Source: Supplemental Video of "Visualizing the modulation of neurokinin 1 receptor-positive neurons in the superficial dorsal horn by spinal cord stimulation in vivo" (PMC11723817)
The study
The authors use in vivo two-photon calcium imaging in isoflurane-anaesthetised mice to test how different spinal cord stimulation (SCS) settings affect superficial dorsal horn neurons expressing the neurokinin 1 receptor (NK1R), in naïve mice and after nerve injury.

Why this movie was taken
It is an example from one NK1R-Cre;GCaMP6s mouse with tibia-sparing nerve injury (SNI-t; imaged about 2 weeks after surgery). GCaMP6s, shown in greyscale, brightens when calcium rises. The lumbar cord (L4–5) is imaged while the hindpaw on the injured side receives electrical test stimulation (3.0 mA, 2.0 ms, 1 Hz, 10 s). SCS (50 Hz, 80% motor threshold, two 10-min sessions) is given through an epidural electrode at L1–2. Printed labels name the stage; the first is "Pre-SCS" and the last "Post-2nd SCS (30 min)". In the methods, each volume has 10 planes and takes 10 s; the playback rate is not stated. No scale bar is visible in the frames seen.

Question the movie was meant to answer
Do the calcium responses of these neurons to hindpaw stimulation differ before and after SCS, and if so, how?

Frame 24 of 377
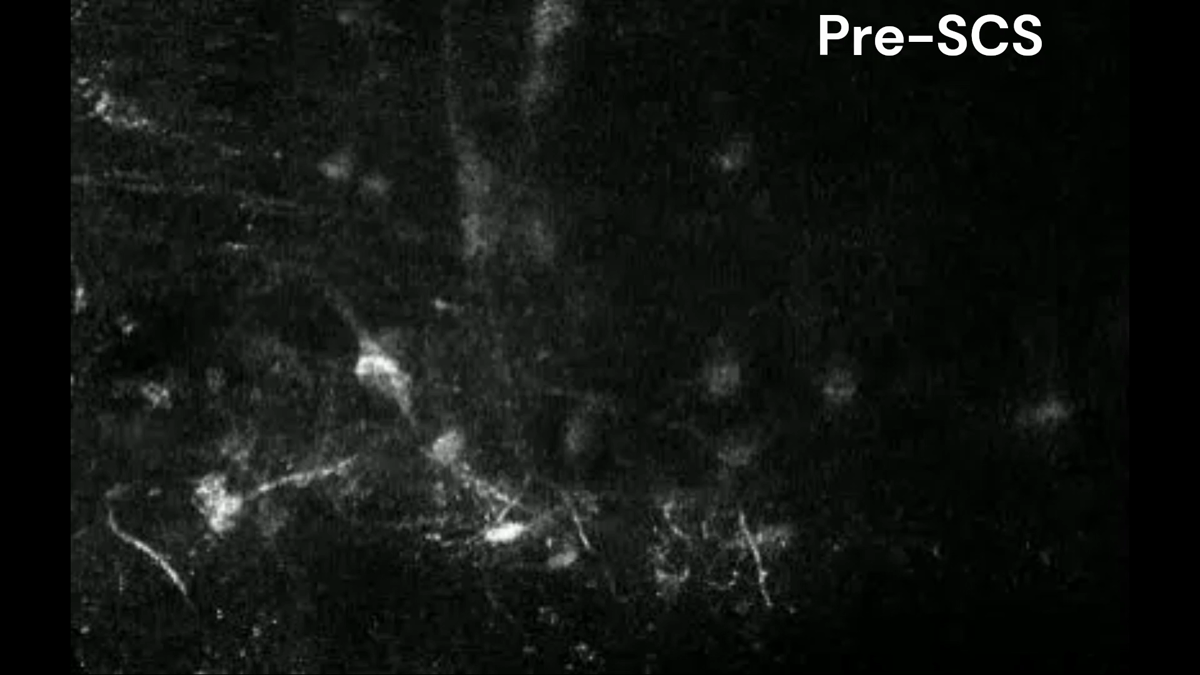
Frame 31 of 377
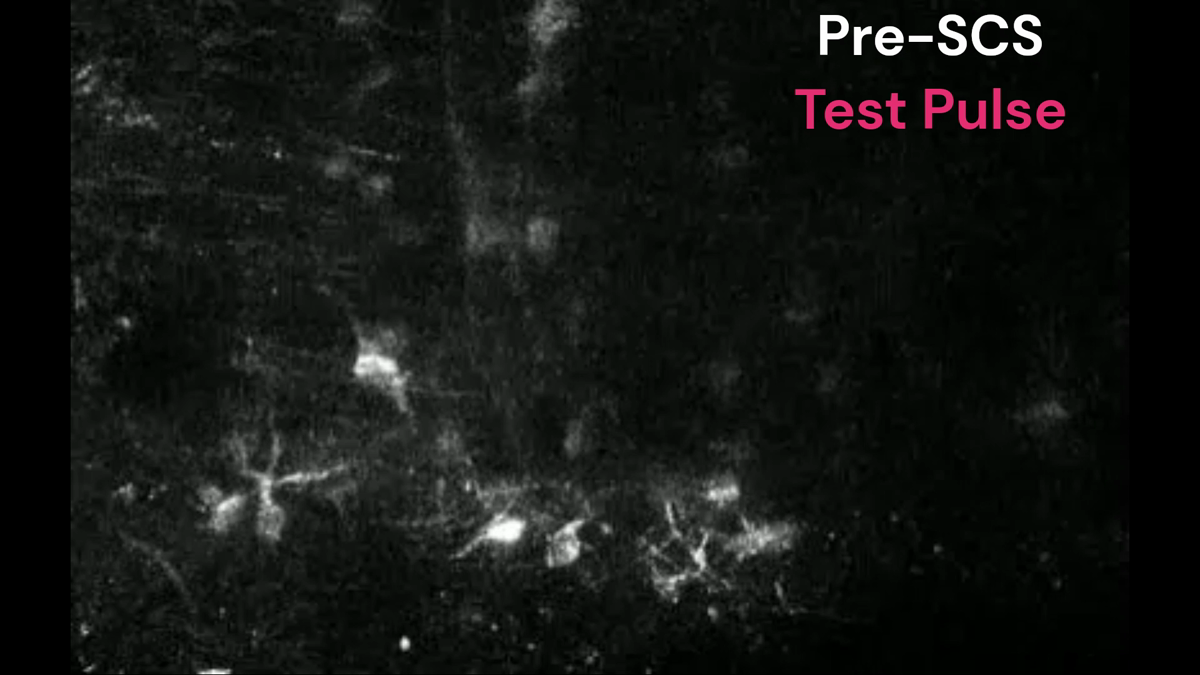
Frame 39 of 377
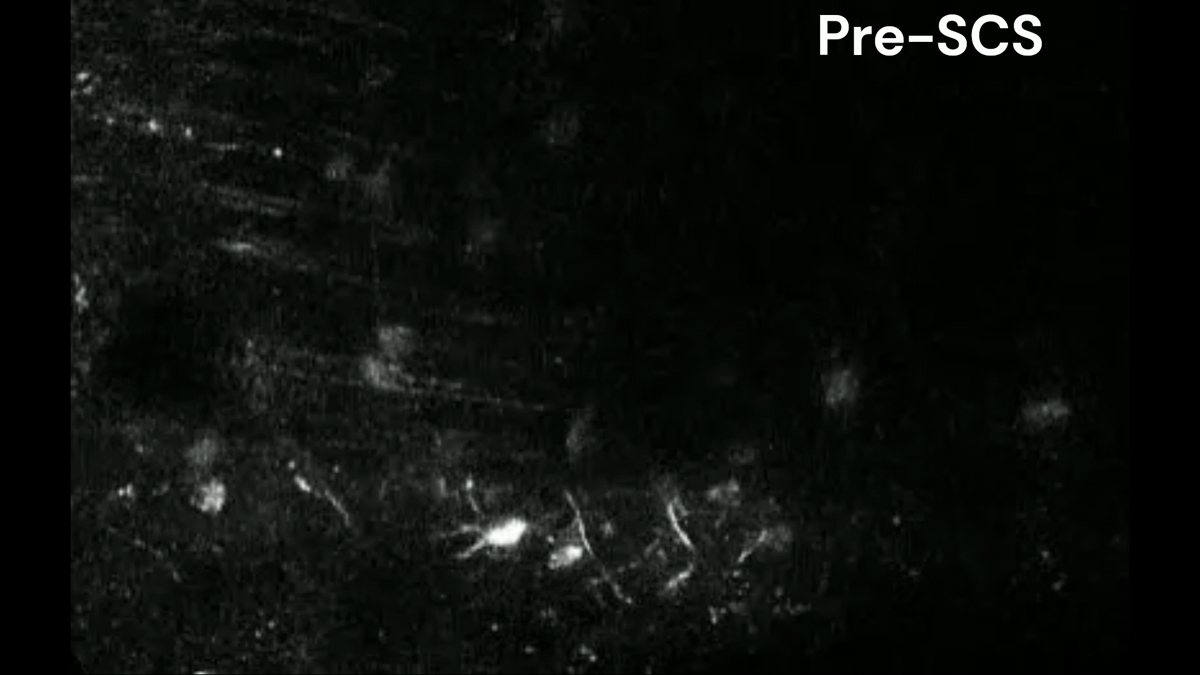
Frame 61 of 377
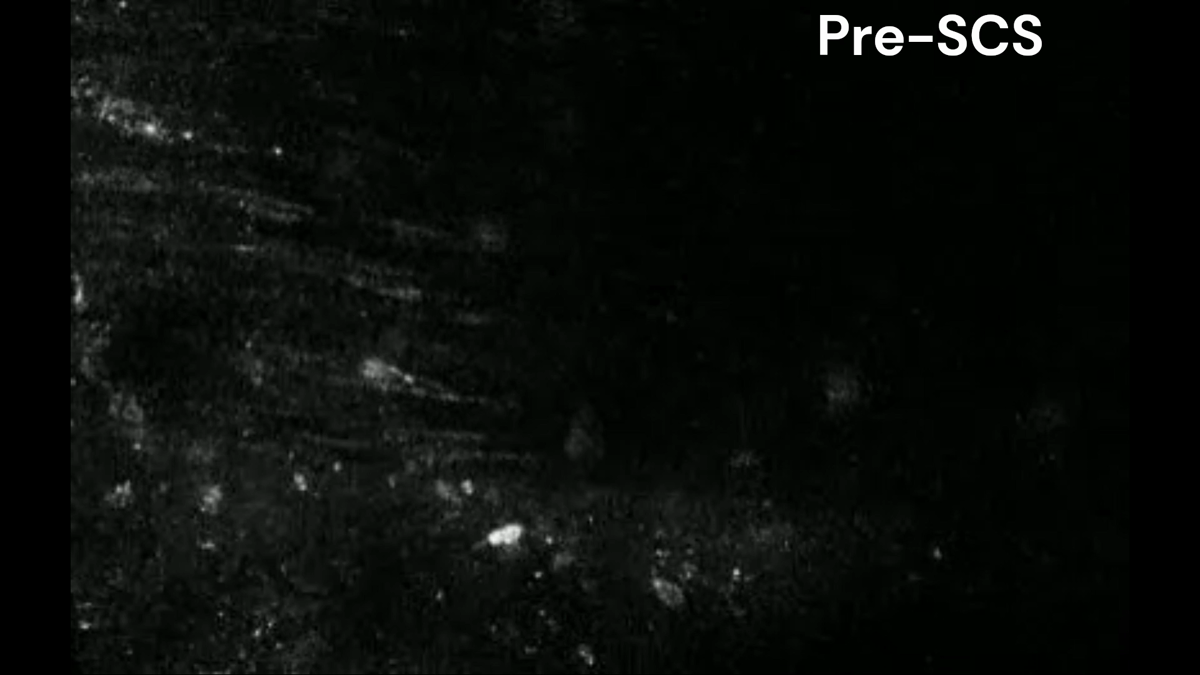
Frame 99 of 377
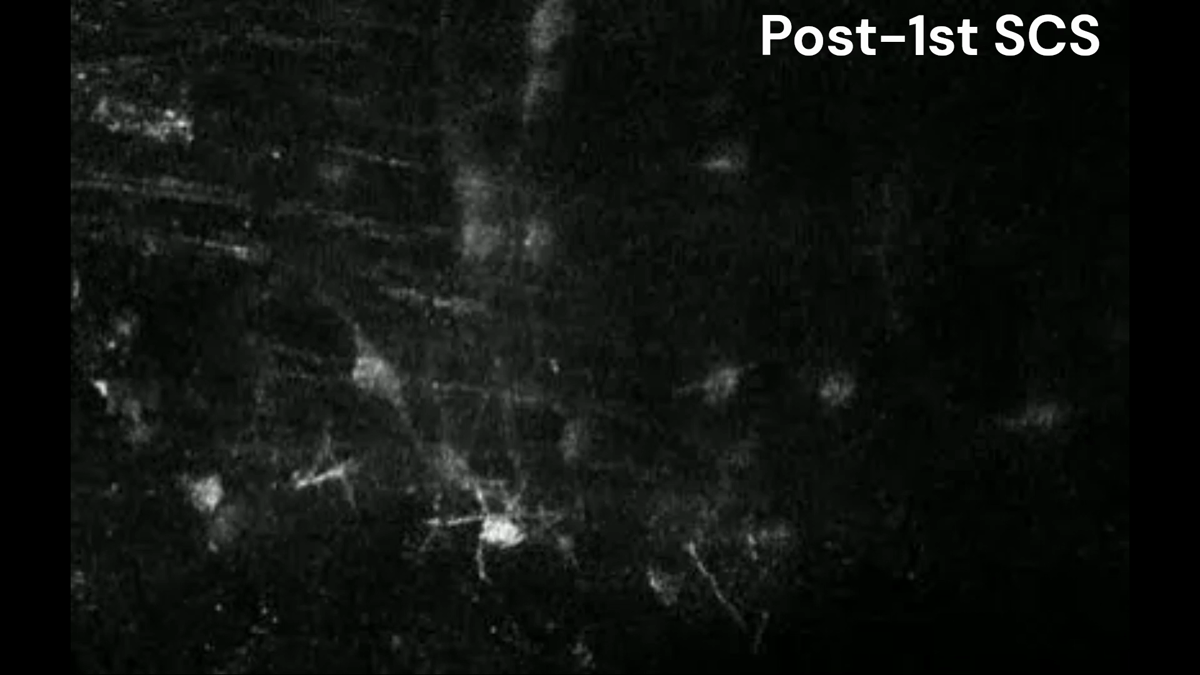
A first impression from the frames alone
After the second SCS, the response builds late instead of peaking at once. My notes recorded that the brightened tissue was near its maximum in the first active image before SCS (about 32%, then 29%). After the second SCS it roughly doubled from the first to the second active image (5% to 11% at 0 min, 4% to 8% at 15 min). The summary said timing did not differ visibly, but this ratio does. Inference: SCS may blunt the initial synchronous afferent component and spare a slower part that depends on summation, such as NMDA receptors, substance P or wind-up. Stimulus onset falling at a different phase of the 10-s volume, or the turned field, could give the same pattern.

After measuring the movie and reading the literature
Later paw-shock responses, probably from slow imaging
In one mouse, after the second round of spinal cord stimulation the weaker calcium response to paw shocks was weighted to later images and lingered in 3 to 5 of the few spinal neurons that could be compared, but each image takes 10 seconds to collect and the tissue had shifted and come into a different focus, so the change is more likely technical than biological.

Not possible here: shock times, single planes, sham animals or a second mouse. The cause stays untested.

The first reader noticed that the paw-shock response, near maximal in its first image before spinal cord stimulation (SCS), doubled from first to second image after the second session. The direction is real in two of three recordings: field-mean ratios are 1.01 before SCS, 1.04 after the first session, then 1.60, 1.78, and 1.24 at 30 min, which the note omitted. Ten of eleven matched cells are brighter in the second image at both early times, against six before SCS. The doubling itself owes much to a fixed threshold.

It does not show blunted afferents with spared wind-up. Each image is built from ten planes taken one per second, and the train lasts ten seconds. Cells at different depths should catch it at different moments, and before SCS they already split between first- and second-image peaks. Moving onset by a few seconds reproduces the altered ratio in simulation. The printed label cannot settle phase, since at 15 min it follows the response. Shocks one second apart cannot be resolved, so build-up within the train is unseen. The field also moved between the first and second sessions, just when the shift appears.

Phase alone does not explain the third image. Of cells lit in the first active image, 3/9 and 1/8 kept over half their rise two images later before the second session, against 5/7 and 5/6 at 0 and 15 min, and 0/7 at 30 min. For C3, lit at once in every recording, that third sample should lie 10-20 s after the train whatever the phase (inference); it goes from baseline to 61 and 50 grey levels and back. This is persistence, not build-up.

But the same test turned up a technical partner: change in tail tracks change in sharpness (rho 0.76, 18 non-independent pairs), so different focal planes may be contributing. That measure is not clean, because a long-lit soma also looks sharper. Nor is recovery at 30 min uniform: unmatched L1 stays raised there for several images.

The paper measures peaks only. Its Fig. 2B shows multi-image rises before SCS and low broad traces afterwards, and its limitations suggest SCS may reduce windup-like sensitisation, the opposite of the proposed reading.

Verdict: a real pattern in the pixels, probably produced by slow sequential sampling and a refocused field, with about a one-in-six chance of briefly lengthened responses in a few cells. Fast single-plane imaging with logged shocks and sham animals would decide it.

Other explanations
1. LONGER TAIL in a few NK1R+ cells (real biology): about 17%. For: tail counts 5/7 and 5/6 against 3/9 and 1/8; paired 5/6 and 5/6; recording-specific decay leaves least residual in the cell fit (4.66; phase 5.23; slow build-up 5.41; no change 6.65). Against: tail change tracks sharpness; fit gaps small; C8 and C9 persist before SCS; C1 and L1 end promptly at 0 min; at 30 min, where matched cells have no tail, unmatched L1 stays raised for several images (179/170/133/116/111 from a baseline of 37-75) and L2 and C9 peak in the third image; no sham; one mouse.
2. BLUNTED synchronous start with spared summation (first reader's NMDA, substance P, wind-up): about 3%. Against: shocks are 1 s apart and images 10 s apart, so build-up within the train is invisible; build-up fits worse than phase or decay; signal 10-20 s after the train is persistence, not build-up; no blocker or afferent recording. The paper suggests SCS mitigates windup-like sensitisation.
3. PHASE SHIFT ALONE, no focus change: about 5% for everything; much likelier for the 2nd:1st ratio only. Against: third-image values.
4. THRESHOLD / BLACK LEVEL: inflates the doubling; baseline median falls from 7 to 3-5 grey levels. Mean and median still shift, so not the whole.
5. Z MOVEMENT: landmark correlation falls during stimulation in all five recordings to a similar extent; cannot be excluded as part of the focus explanation. (1, 2, 3 and the main explanation share the probability; 4 and 5 are contributors.)

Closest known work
Nearest: PMC11723817 (source, opened; figures 6, 7, 21-23, 35). Same data type, amplitude suppression and plotted traces; what is left as new is only the within-trial duration in a few cells, which is unproven.
PMC4184817 (passages opened): 50 Hz SCS in nerve-injured rats with flavoprotein imaging of sciatic-evoked dorsal horn response; intensity and area fall, significant only right after SCS. Differs: passages read do not report response shape after SCS.
PMC7613464 (passages opened): GCaMP6s in lamina I projection neurons, paw shocks at 0.2-1 Hz; loss of NCX3 slows calcium clearance in cultured neurons and increases wind-up. Differs: no SCS; a lead only.
PMC9440908 (passages opened) and PMC4123881 (passages opened): multi-plane two-photon dorsal horn imaging at 1 Hz per plane and 0.43 s per frame; no SCS in the passages read.
PMC8158340 (opened; passages found were references only): SCS waveforms and dorsal horn firing.
PMC11101906 (search listing only): nerve injury lowers synchrony of dorsal horn firing.

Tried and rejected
Duplicate or spliced images: none. Saturation: few pixels. Label as stimulus time: rejected. One band of the field driving the shift: all five horizontal bands rise from 1st to 2nd image at 0 and 15 min. Phase alone: rejected for the third image. Slow build-up kernel: worst of three one-change models. Lit-object counts without cell matching (>50% at third image: 4/19, 0/12, 10/21, 11/20, 2/19) are only supportive: in quiet images, noise-selected pixels kept 0-0.5 two images later. Weak spots: C1 at 15 min and C4 before SCS show no usable rise; recentring moved some ROIs, C10 most, so a check used nearly fixed ROIs. C3 rises spontaneously one image before the response at 30 min (12, 20, 38, then 54), which lowers its measured tail there; a late-image baseline still gives only 0.11. Matched-cell peak rises barely fall after the first SCS (56 to 53), so 'suppression without shift' there rests on the field mean. First registration script failed and was rerun.

